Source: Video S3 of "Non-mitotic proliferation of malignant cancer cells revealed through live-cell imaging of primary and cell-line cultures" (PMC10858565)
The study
The authors culture cells from patients' brain tumours, benign and malignant, and film them to record how they behave and divide. They also film two cancer cell lines given anti-cancer drugs, which are not listed for this movie.

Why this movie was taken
It gathers eight clips, played one after another and labelled A to H "Tunneling", the authors' word for thin tube-like links between cells. A, G and H: Case 1, a twice-recurrent Grade III hemangiopericytoma, after chemotherapy before surgery. B, D, E and C: Cases 4, 7, 8 and 6, meningiomas (the paper also calls Case 7 a breast cancer metastasis). F: Case 70, a brain metastasis of breast cancer. A is grey transmitted light; H is blue fluorescence, and G and H are cited for Hoechst 33342 (DNA dye) staining. Methods give a frame every 5 min (phase contrast) or 8 min (Hoechst); no clock seen in the two frames checked. Scale bars 20 µm; H also has a bar marked "20 pixels".

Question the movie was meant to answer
Do the cells form thin extensions or links to other cells, and where is material, including Hoechst-stained material, over time?

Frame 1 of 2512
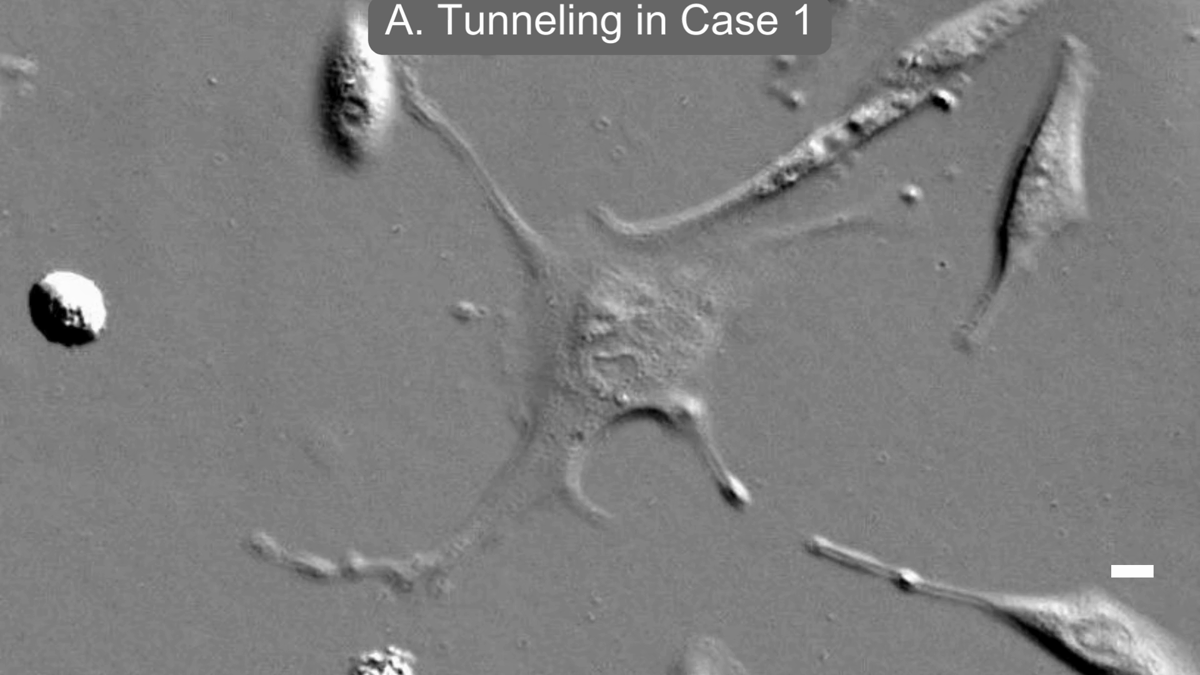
These are tumour cells from a twice-recurrent hemangiopericytoma, a mesenchymal tumour, grown sparsely enough that each must reach across open substrate to touch another. Such cells normally spread and crawl by pushing out actin-driven protrusions, gripping the surface through adhesions and pulling in their rear with myosin; microtubules support longer arms and carry organelles along them. In other cells, tunnelling nanotubes, thin actin-based bridges held above the substrate, can pass vesicles or mitochondria between neighbours. The movie asks whether these cells make such links, and where material goes.

At the start, the large central cell is flat and well anchored, with a granular, organelle-rich centre and several arms, some around 100 µm long. One arm reaches toward a thick, elongated cell, and a spindle-shaped neighbour's tail ends close to the central cell's margin, but relief contrast cannot show whether membranes are joined. Another arm points toward a neighbour's process across a gap of roughly 40 µm, so those two are not visibly linked. The arm in the close-up is swollen at intervals, which could mean packed cargo or a tail retracting under tension; one frame cannot decide. These arms look broader than typical nanotubes. The isolated round cell may be dividing, detaching or dying.

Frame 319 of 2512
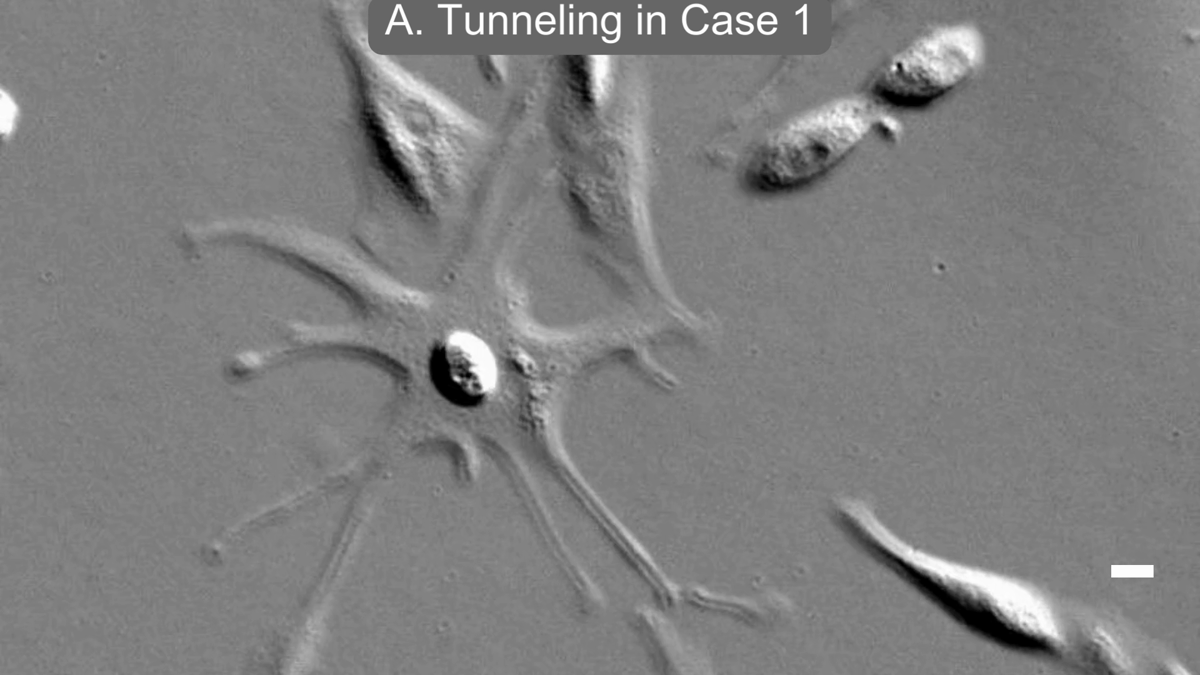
The central cell keeps rebuilding its arms, probably by actin-driven extension, adhesion failure and myosin-driven retraction, so its contacts with neighbours are temporary. One arm reaches the spindle-shaped cell and later ends free; another meets the elongated cell's tip, then loses it. The boldest goes to the neighbour that first lay across the open gap: the arm thins ahead as it grows, spans about 200 µm and touches that cell's tip. Its thin outer part soon breaks, leaving beads at the neighbour's tip, briefly reappears as a beaded thread, then parts for good, and the thick part withdraws. The beads could be membrane left behind; no material visibly enters either cell. By now up to ten arms radiate, and one meets the tip of a newly arrived cell. Broad, changing arms look more like exploratory protrusions than stable nanotubes.

The isolated round cell broke into blebs, so dying is its likeliest fate. A refractile, cell-sized body has also risen from the flat central cell three times, flattening away in between, the second time abruptly. Each time it builds up in place with no second cell arriving, which favours the central cell's own body rounding; a cell or corpse on top or engulfed remains possible.

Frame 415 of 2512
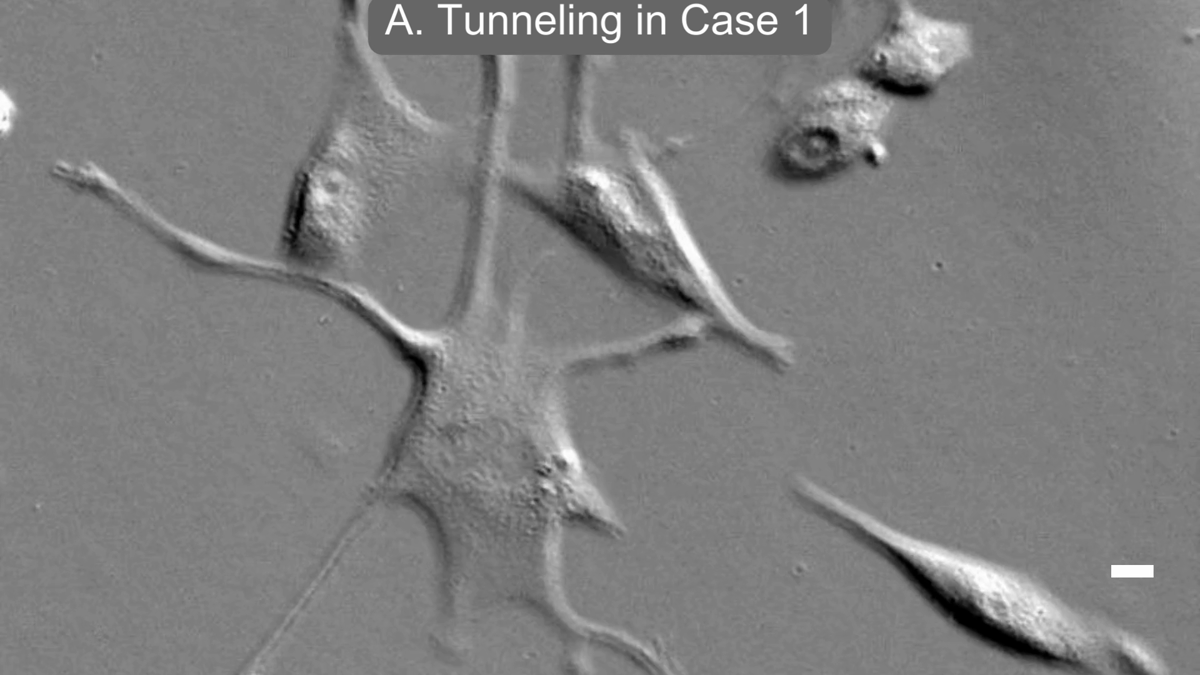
The central cell has spread again and is pulling its body away from its upper neighbours, its arms probably serving as tethers under actomyosin tension. The refractile body vanishes abruptly, leaving one broad, granular cell body with no corpse and no second cell beside it. That favours the central cell's own body having rounded while its arms stayed attached. A loose corpse floating off, or division without separation, remains possible.

As the body shifts, the arm behind it draws into a straight, narrow cable, while a side arm's tip advances to make a much longer process. The arm meeting the neighbour's tip persists but thins and roughens, a longer-lasting contact than earlier ones. That neighbour's body moves down its own process toward the meeting point, probably by migration guided by its adhesions. The central cell's refractile granules travel with its body and do not visibly enter that arm, so contact is supported, but transfer or open continuity is not.

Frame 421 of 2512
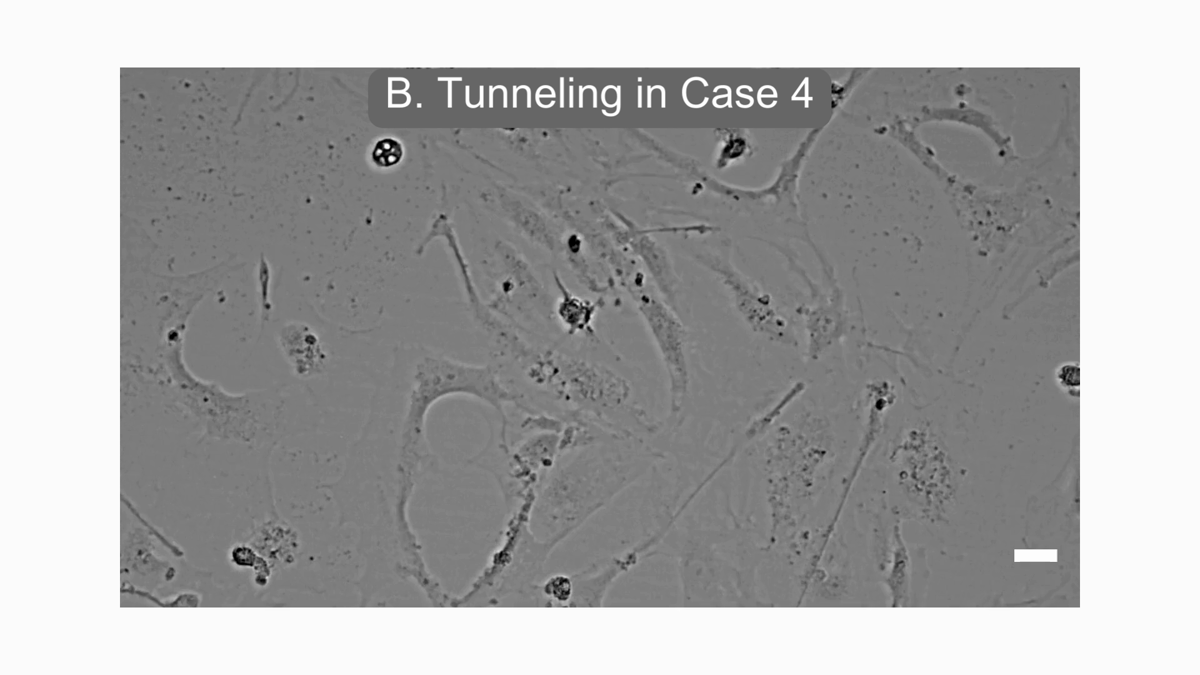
This is a different culture, so nothing here continues the earlier cells' story. These meningioma cells are flatter and more crowded than the hemangiopericytoma cells, and several overlap or touch. Some have smooth, inward-curving margins, and one arches around a large oval of open substrate. In other adherent cells, such arcs form where contractile actin pulls the edge inward between firm adhesions, so these cells are probably under similar tension.

Two straight, narrow processes, each roughly 100 µm long, are the clearest candidate links. One has a swollen, granular end holding a dark body, which could be a small cell body, packed vesicles or attached debris; the other seems to end without a clear partner. Either could be advancing or be a tail left by a migrating cell. Several cells hold clustered granules, probably vesicles or lipid droplets, which could serve as natural tracers. No transfer or open connection can be judged yet.

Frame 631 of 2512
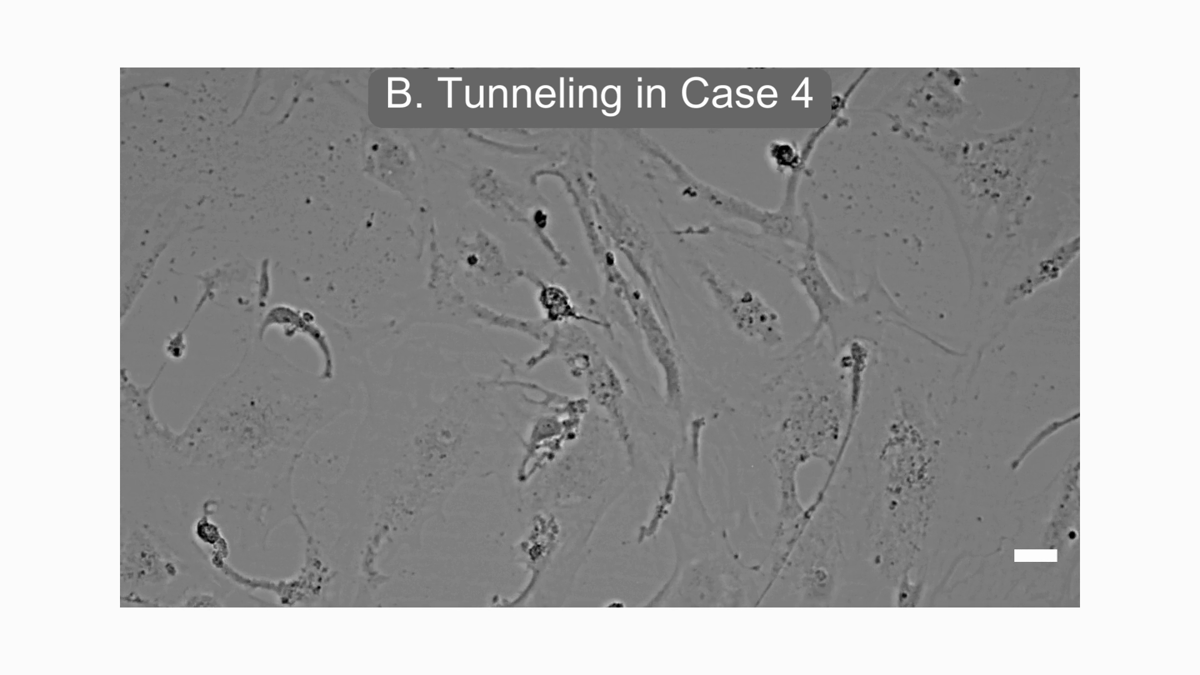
The process without a clear partner is drawn out into a longer, finer bridge and then falls apart. Its thick end stretches both ways: the tip advances about 30 µm, probably driven by actin, until it touches or passes close to the granular end of the other long process, while the rear of the thick part swings back, bending where the shaft pulls on it. Late on, the fine extension disappears abruptly and the rest shortens toward the bend. The shaft behind parts too, so a short stub and a beaded piece are left as separate remnants with no traceable link to a cell body. Anchorage probably failed under tension at both ends. The other process persists, keeping its dark body at its end, with no visible transfer.

Links also form as cells pull apart. At the lower left, a dark body and a granular body that lay together separate, drawing a curved strand between them; this could join two cells or be one stretched cell. Elsewhere, a thin process loses its middle but leaves its granular tip in place, like an adherent remnant. The large arch breaks down too, perhaps as its anchors release, while the round vacuolated cell appears to flatten and spread.

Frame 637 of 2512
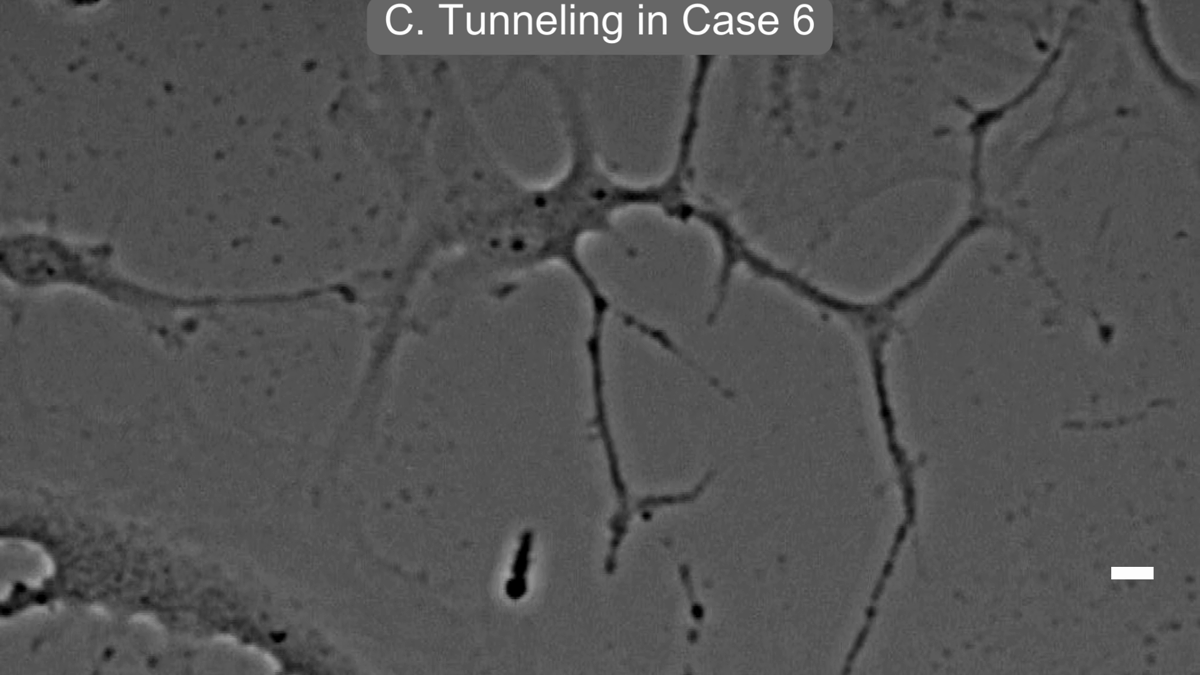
This is a third culture, so these meningioma cells do not continue the earlier ones. One central cell carries a branching system of arms, some running well over 200 µm from its body. The margins between arms curve deeply inward and the forks are webbed, as expected where actomyosin tension pulls membrane between firm anchors. Microtubules probably support such lengths. The forks could arise as tips split, or as a spread edge retracts between anchors and leaves arms behind; some could be meetings with another cell's process.

A left-hand neighbour's process ends in a dark, swollen tip roughly 20 µm short of the central cell's faint margin, making it the clearest candidate for a new link. Many arms are beaded, and detached beaded pieces and a dotted thread ending in a dark body resemble remnants of withdrawn processes, though beads could also be cargo. Dark inclusions in the central cell could serve as natural tracers, but no transfer can be judged yet.

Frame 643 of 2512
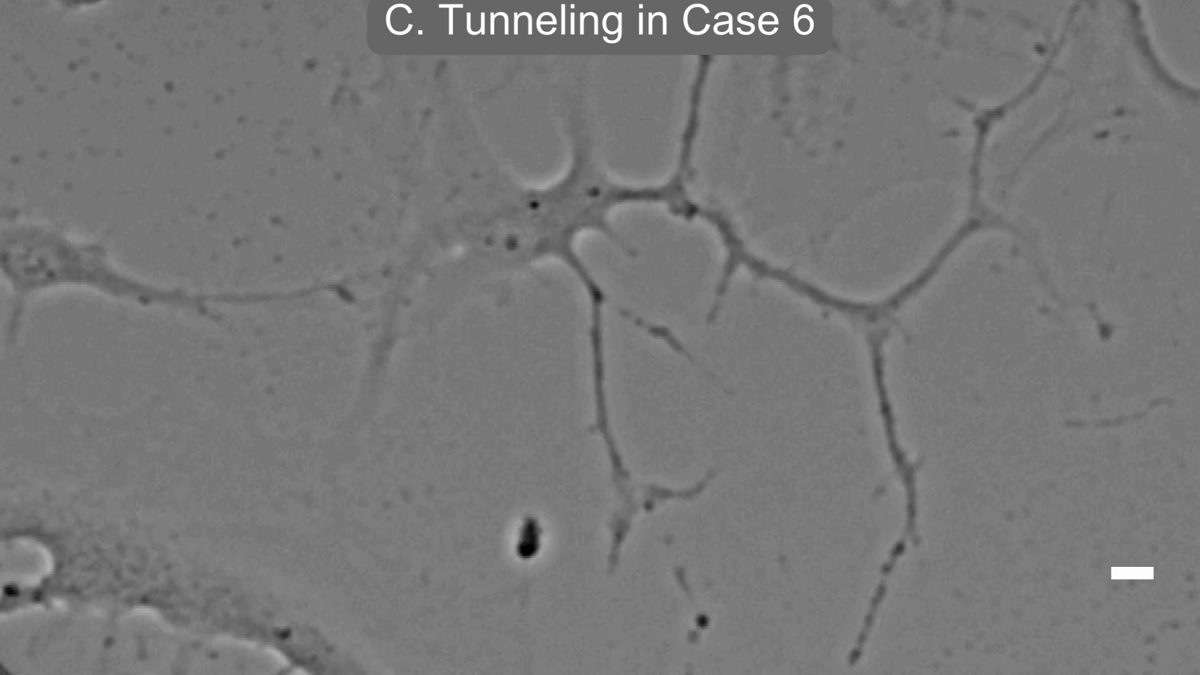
The central cell holds nearly its whole branching system in place, so its anchors and internal support, probably microtubules, are keeping pace with the tension pulling its margins inward. Its forks and curved margins barely move over this short interval, and change is confined mostly to the ends. The fork at the end of the lower arm becomes paler and more webbed, as if membrane is spreading thinly there, while the longest right-hand arm now ends visibly near where it had run out of view, perhaps after a slight retraction.

The left-hand neighbour puts out a short new process from its body, but its dark tip does not advance, so the candidate link remains unmade. The compact dark body loses its tail early on; a loosely held cell or fragment could have rounded up or tipped over.

Overall contrast falls, so fainter beads and inclusions are not evidence of moving cargo. No transfer is visible.

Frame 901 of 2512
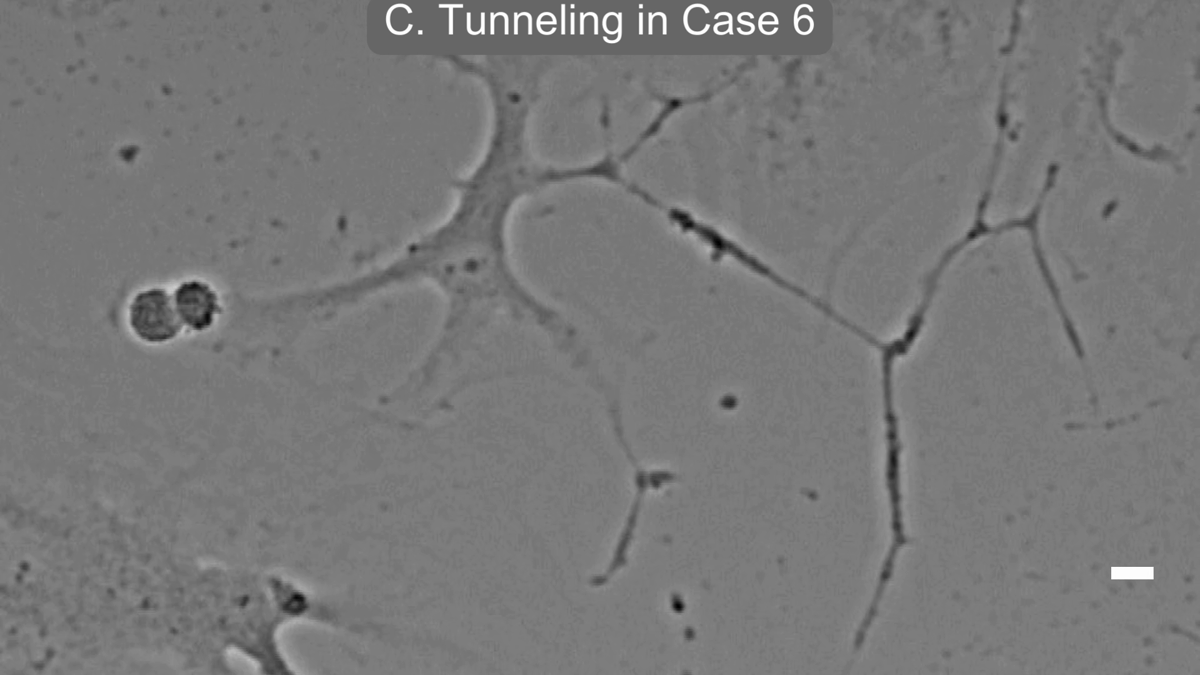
The left-hand neighbour finally makes the candidate contact, then divides beside it. Its tip first retreats a little, then advances as a thicker process until it meets or overlaps the central cell's spread margin. The neighbour then shortens along this process: its body slides in, it draws in both ends and rounds up near the meeting point, then elongates and cleaves into two similar round bodies that stay pressed together. This order fits mitotic rounding and cytokinesis, although no marker shows its chromosomes. It also removes the new link, because the process is withdrawn into the rounding cell. The central cell thickens an arm toward the pair, but no material visibly crosses.

The central cell's branched arm pulls straight under tension. Late on, its long dark swelling slides about 12 µm toward the body while a smaller bead nearer the body slides outward about as far, until the two meet. Opposite movements in one arm are hard to explain by cytoplasm simply being drawn back. The lower arm thins while its forked tip stays anchored.

The compact dark body reaches the lower-left cell and then travels with it, so it is probably stuck to or engulfed by that cell: material acquired by direct contact, without a visible tube.

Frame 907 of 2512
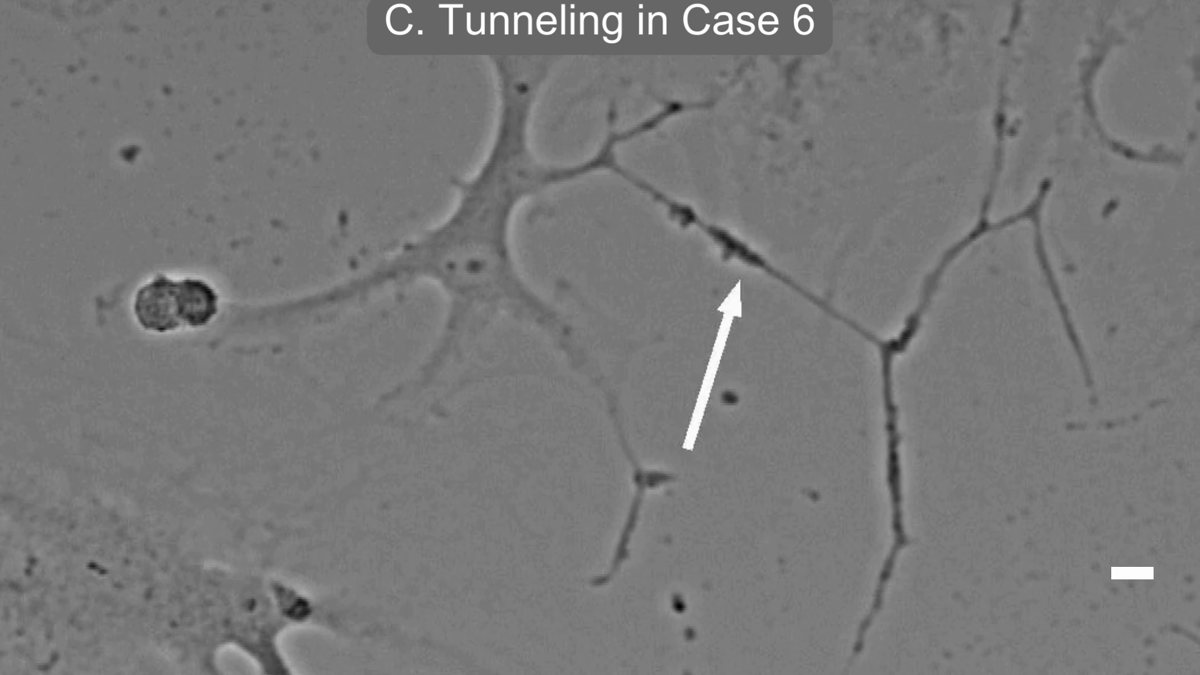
The central cell's long arm redistributes its contents locally: the dark swelling the authors mark with an arrow pulls apart into two lumps joined by a thin strand. The lump nearer the cell body barely moves, while the larger one shifts outward by about 7 µm, reversing its recent inward slide. Known explanations include packed organelles separating along microtubules, or membrane tension pinching cytoplasm into beads; the short side spikes also suggest local actin activity. The larger lump stays well short of the next fork, so material moves within an arm, with no visible delivery to another cell.

Two of the dark inclusions I proposed as tracers sit inside a pale oval and are probably nucleoli, so they cannot report transfer.

The two round bodies, probably new daughter cells, stay pressed together and have not yet flattened. The arms otherwise hold their anchors.

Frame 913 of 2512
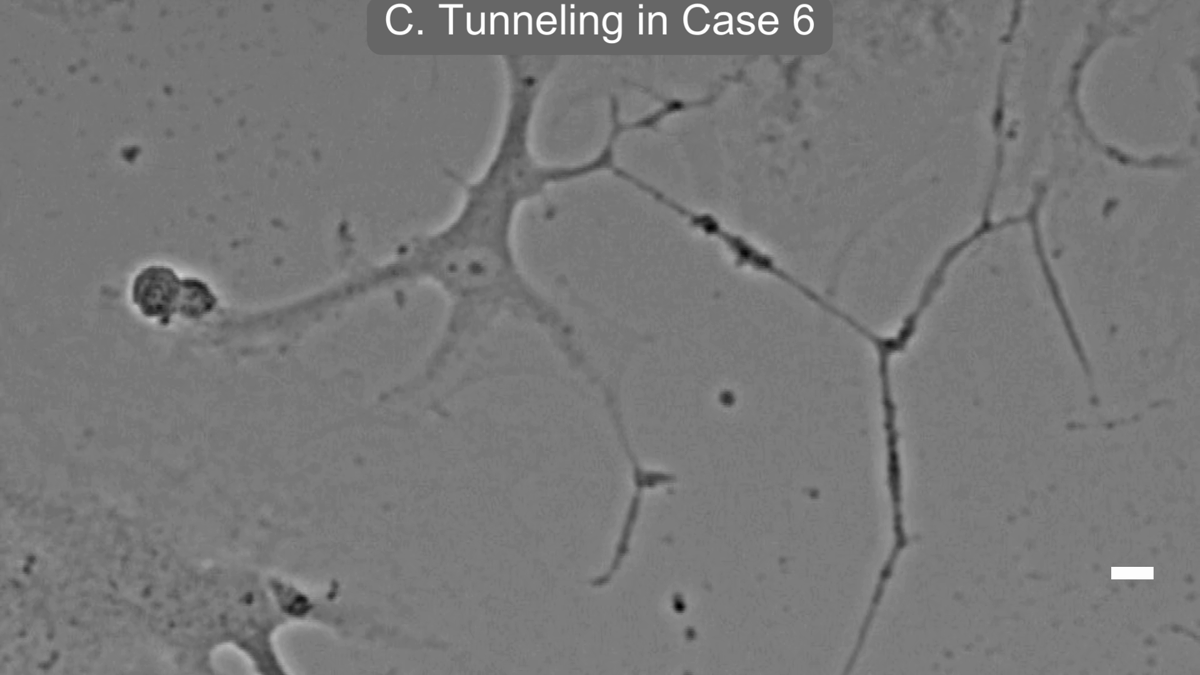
The central cell's arm carries its contents outward as a loosely connected train. The inner lump moves about 10–15 µm away from the cell body and the outer one somewhat less, so the thin strand between them shortens. Most of this shift comes early, then both lumps nearly stall. The fork behind them stays put, so they are sliding along the arm rather than riding on a stretching one. Both lumps now move, which weakens simple pinching into two beads; motor-driven transport along microtubules or a travelling bulge of cytoplasm and membrane fits better. The train still lies well short of the next fork, so this is transport within an arm, not delivery to another cell.

The lower branch thins and smooths toward its tip, perhaps as the tip extends.

The paired daughters tilt against each other, so one now looks smaller and partly overlapped, with a small bleb below. Blebs are common in daughter cells soon after cleavage, so this alone does not point to death.

